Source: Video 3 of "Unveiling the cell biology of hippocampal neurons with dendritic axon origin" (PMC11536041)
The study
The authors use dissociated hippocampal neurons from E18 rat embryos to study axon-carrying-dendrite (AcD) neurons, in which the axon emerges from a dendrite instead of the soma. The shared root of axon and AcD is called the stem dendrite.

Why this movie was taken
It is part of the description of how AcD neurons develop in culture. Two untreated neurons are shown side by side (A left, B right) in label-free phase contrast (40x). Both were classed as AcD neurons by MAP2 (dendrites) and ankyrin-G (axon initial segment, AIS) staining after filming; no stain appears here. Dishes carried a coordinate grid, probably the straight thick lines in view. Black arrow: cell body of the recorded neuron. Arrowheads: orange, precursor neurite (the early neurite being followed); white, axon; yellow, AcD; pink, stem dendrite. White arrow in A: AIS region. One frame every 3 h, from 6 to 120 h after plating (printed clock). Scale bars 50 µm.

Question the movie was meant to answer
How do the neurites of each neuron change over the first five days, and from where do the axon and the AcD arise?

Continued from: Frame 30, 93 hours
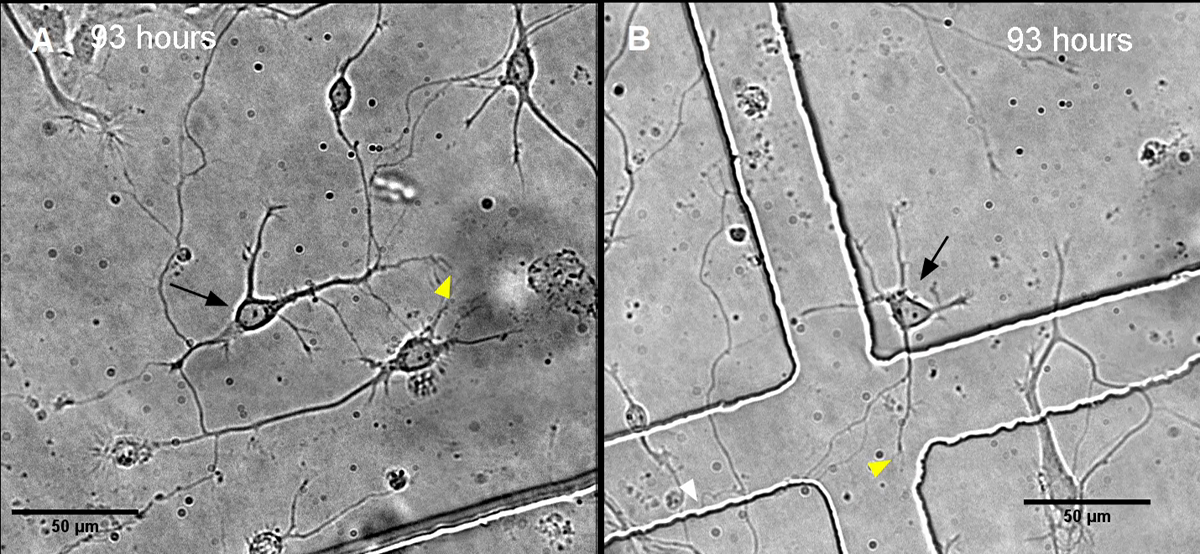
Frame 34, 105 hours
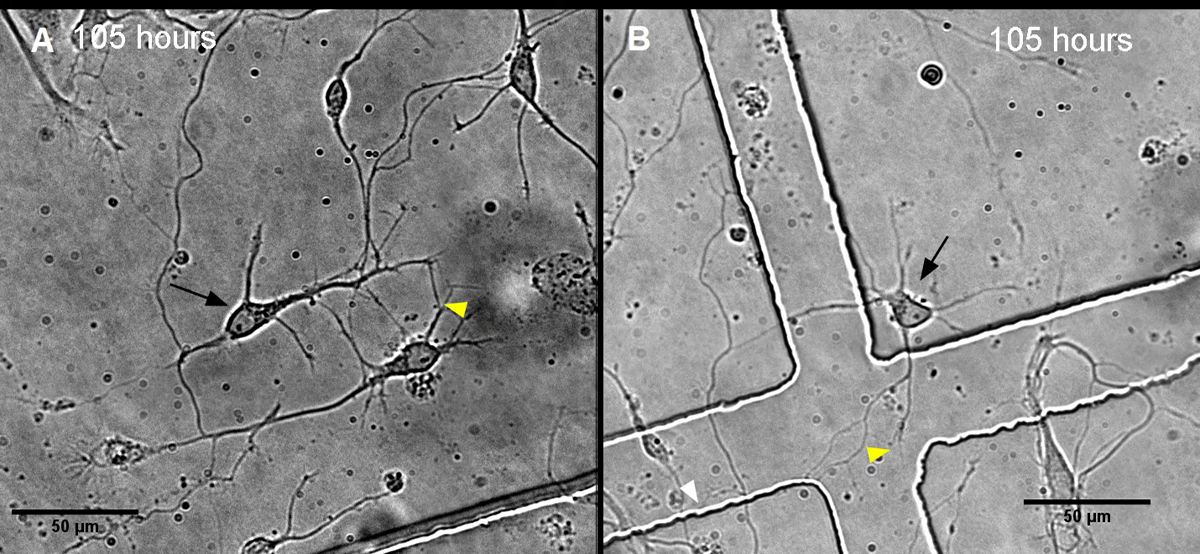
Neuron A's AcD keeps exchanging contact for free exploration, but its shaft is consolidating. The arm thickens and sends a thin bridge to the neighbour's dendrite by 96 h, then curves into it by 99 h. At 102 h it is free again, yet this time it stands straight and points away, about 35 µm beyond the axon fork, rather than collapsing. By 105 h it is shorter and a descending strand restores the bridge, although the dendrite may supply part of it. More microtubules in the shaft would explain why losing contact no longer collapses the arm; adhesion at the tip remains weak. A's upper neurite lengthens through 102 h, then pulls back 15–20 µm. Beyond the fork, neighbouring strands run closely along the axon-linked process, probably fasciculating and hiding the axon's own path.

B's side-directed somatic neurite regrows about 15 µm, mostly by 96 h, so its withdrawal was transient. Its AcD shortens slightly by 105 h, while the axon marker stays put.

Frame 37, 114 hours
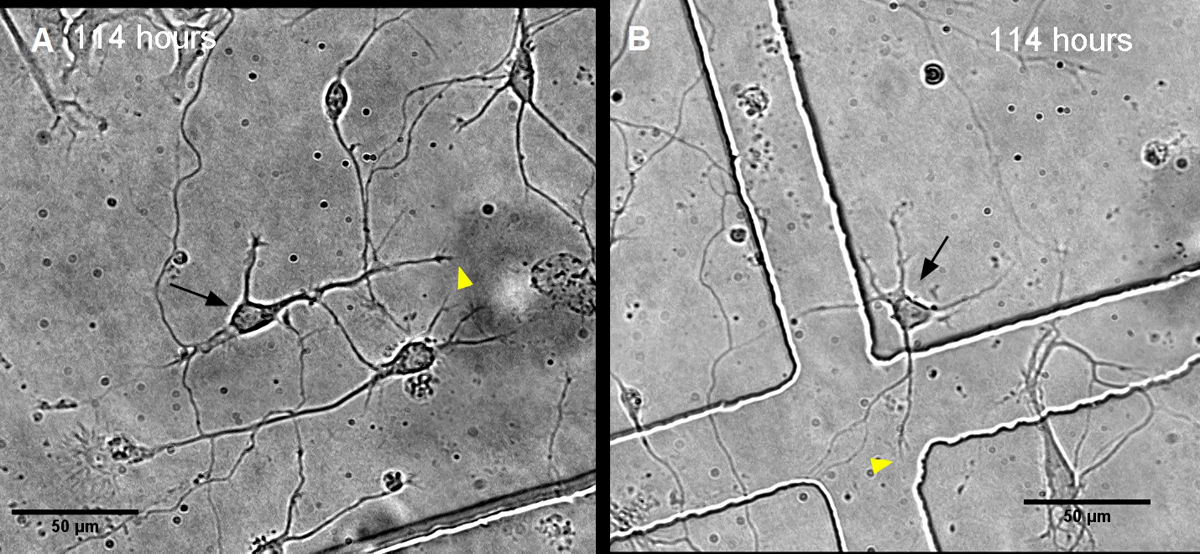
Neuron A's AcD again gives up its neighbour without collapsing, which supports a consolidating shaft with weak adhesion at its tip. The arm curves into the neighbour's dendrite at 108 h and has a thinner bridge plus an outward spur at 111 h. By 114 h it is free, straight and about 30 µm beyond the axon fork, while the dendrite has thinned to a short strand. Growth probably switched to the spur as tension or failing adhesion broke the bridge.

A's stem side branch to the neighbour's soma thickens. A long process also links the soma-side neurite to processes below by 111 h, perhaps partly supplied by the lower neighbour. The upper neurite lengthens, then shortens to a splayed tip by 114 h.

In B, the AcD fluctuates with little net growth. The axon marker shifts outward by 108 h and is absent from 111 h, so axon extension can no longer be followed; its loss does not show retraction. A neighbouring soma nearby moves about 20 µm.

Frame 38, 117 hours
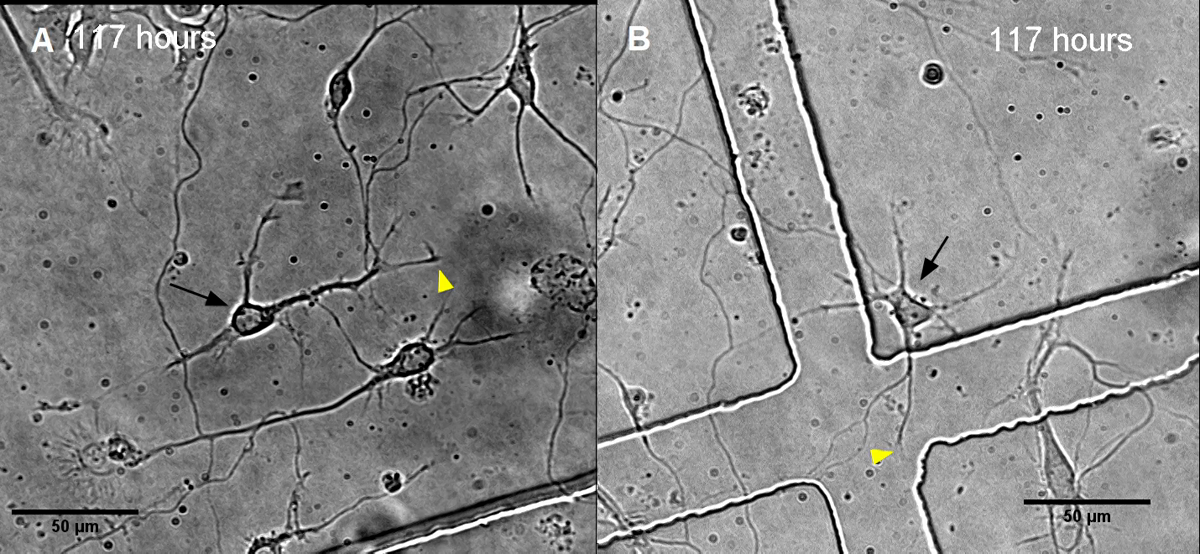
Neuron A reshapes its AcD and reinvests in a somatic neurite. The distal AcD thins sharply just past the axon fork, shortens by about 5 µm and ends in a small fork, while the stem stays thick. So the shaft consolidation I inferred at 105–114 h was at least partly reversible. The distal arm probably lost microtubule mass while actin at its tip explored new directions. Beside the fork, the thin upward twig that had reached the strands above at 111 h thickens again; whether it belongs to the AcD or the axon-linked process is not clear. The strand descending from there toward the neighbour's soma shrinks to a short remnant.

A's upper neurite regrows about 10 µm to a splayed tip, with a flat, thin patch just beyond that may be the lamella of its growth cone, so the mature-looking stem still does not silence its rivals. The basal link fades. An upper neighbour's dendrite also loses its long contact and ends freely, so unstable contacts are not peculiar to AcDs.

In B, the AcD changes by only a few micrometres, and a fine neighbouring process appears to reach toward its soma.

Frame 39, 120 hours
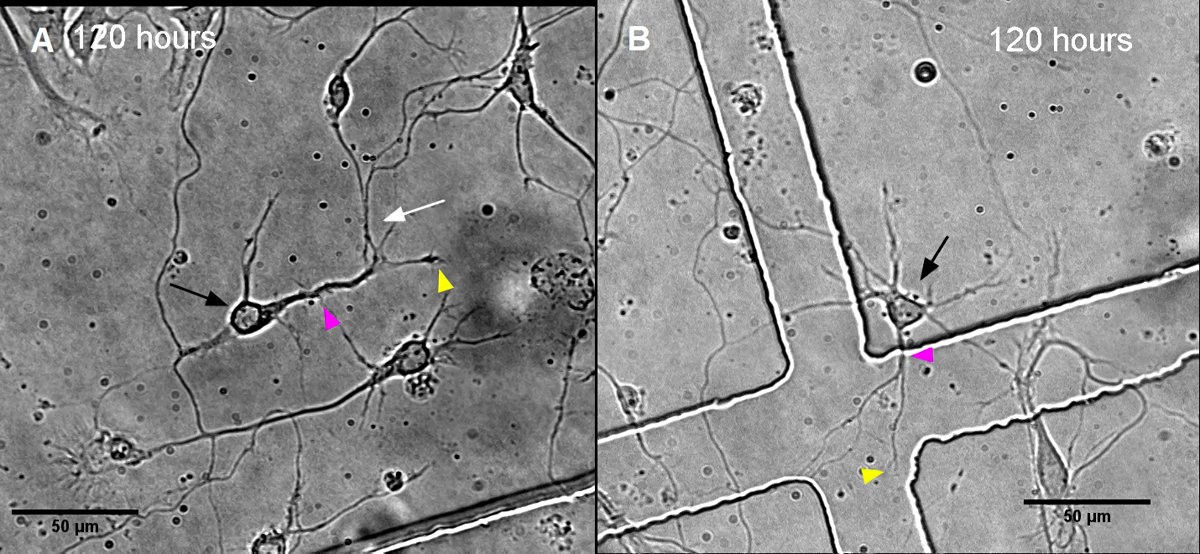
By five days both neurons keep the shared-root layout while their distal neurites stay plastic. Neuron A's thick stem still runs about 55 µm to the fork, and the newly marked AIS region lies some 20 µm beyond it, on the axon side. If correct, spikes would start far from the soma but close to AcD input; a thin twig runs beside the process, so the exact axon path remains uncertain. A's AcD holds its length but replaces its terminal fork with a swollen, pointed end, probably reorganised actin and stalled cargo. Its upper neurite becomes slender-tipped yet lengthens further, from about 37 to 45 µm, so the reinvestment continues. One process of the upper neighbour rejoins the strands running toward A's axon, and another regains, through a kinked course, the partner it had lost at 117 h, probably by adhesion and zippering.

In B, the AcD gains about 8 µm, within its earlier fluctuations, from a stem of about 20 µm. A process now links B's soma to the adjacent neighbour, though either cell could have made it. Both histories favour one early neurite branching into axon and AcD.

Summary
Cultured hippocampal neurons rebuild polarity without tissue cues, and in AcD neurons one early neurite comes to serve both axon and dendrite. At 6 h both neurons carry several short neurites and none dominates; in A the precursor becomes the longest only at 21 h. In B an axon is marked on the precursor at 18 h and an AcD at 21 h. A's precursor first grows to about 60 µm, then forks between 27 and 33 h. Local actin protrusion followed by microtubule entry probably creates such branches. A's stem then thickens and persists, while its AcD repeatedly gains and loses contact with a neighbour's dendrite (for example bridged at 105 h, free at 120 h). B's AcD reaches almost 50 µm at 48 h, then extends and withdraws with little net gain. Somatic neurites keep growing and shrinking in both cells, so axon formation does not permanently silence rivals. By 120 h stems of about 55 µm (A) and 20 µm (B) remain. A's marked AIS region lies beyond the fork, which could let AcD input reach it without crossing the soma, as reported for AcD cells in rodent hippocampus (PMC9159751).

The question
The movie answers this partly. In both neurons, one precursor neurite leaves the soma and later gives rise to axon and AcD; its proximal part becomes the stem dendrite. The axon appears as a side branch behind the tip, and the tip continues as the AcD. A shows this best: no axon branch at 27 h, a fork at 30–33 h, and a thick stem at 57–120 h. In B, debris obscures the branching at 18–27 h, but the fork is clear by 33 h. In a companion recording of another AcD neuron the arms are reversed, with the axon as the long arm and the AcD a short side arm by 18 h; in a non-AcD neuron the axon leaves the soma directly. The other neurites fluctuate and neighbours join the network. Axon length remains unresolved: A's branch meets a neighbour's process, and B's marker shifts, then disappears from 111 h. Phase contrast cannot show AIS assembly or dendritic identity, and so few cells cannot establish a general route.

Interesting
A's AcD tip repeatedly loses its neighbour while the stem holds. Weak tip adhesion on a microtubule-stabilised root could explain this. The cycle is fairly certain, though the neighbour may supply part of the bridge. Label the two cells differently, image microtubules and F-actin, and inhibit myosin II.

A's axon branch is a stub at 33 h, when a neighbouring cell's neurite ends about 8 µm away; they are joined by 36 h. That cell's soma later moves about 50 µm away by 72 h while the linking processes remain. Contact might guide or stabilise the axon, or the two may simply bundle. Confidence is low. Compare isolated and paired neurons, or cut the neighbour's process with a laser soon after the fork forms.

A's upper neurite regrows from about 26 µm at 114 h to 45 µm at 120 h, despite the established stem. Polarity may leave other neurites competent to grow. The regrowth is fairly certain, its meaning uncertain. Cut the axon beyond the fork and test whether this neurite or the AcD becomes ankyrin-G positive.

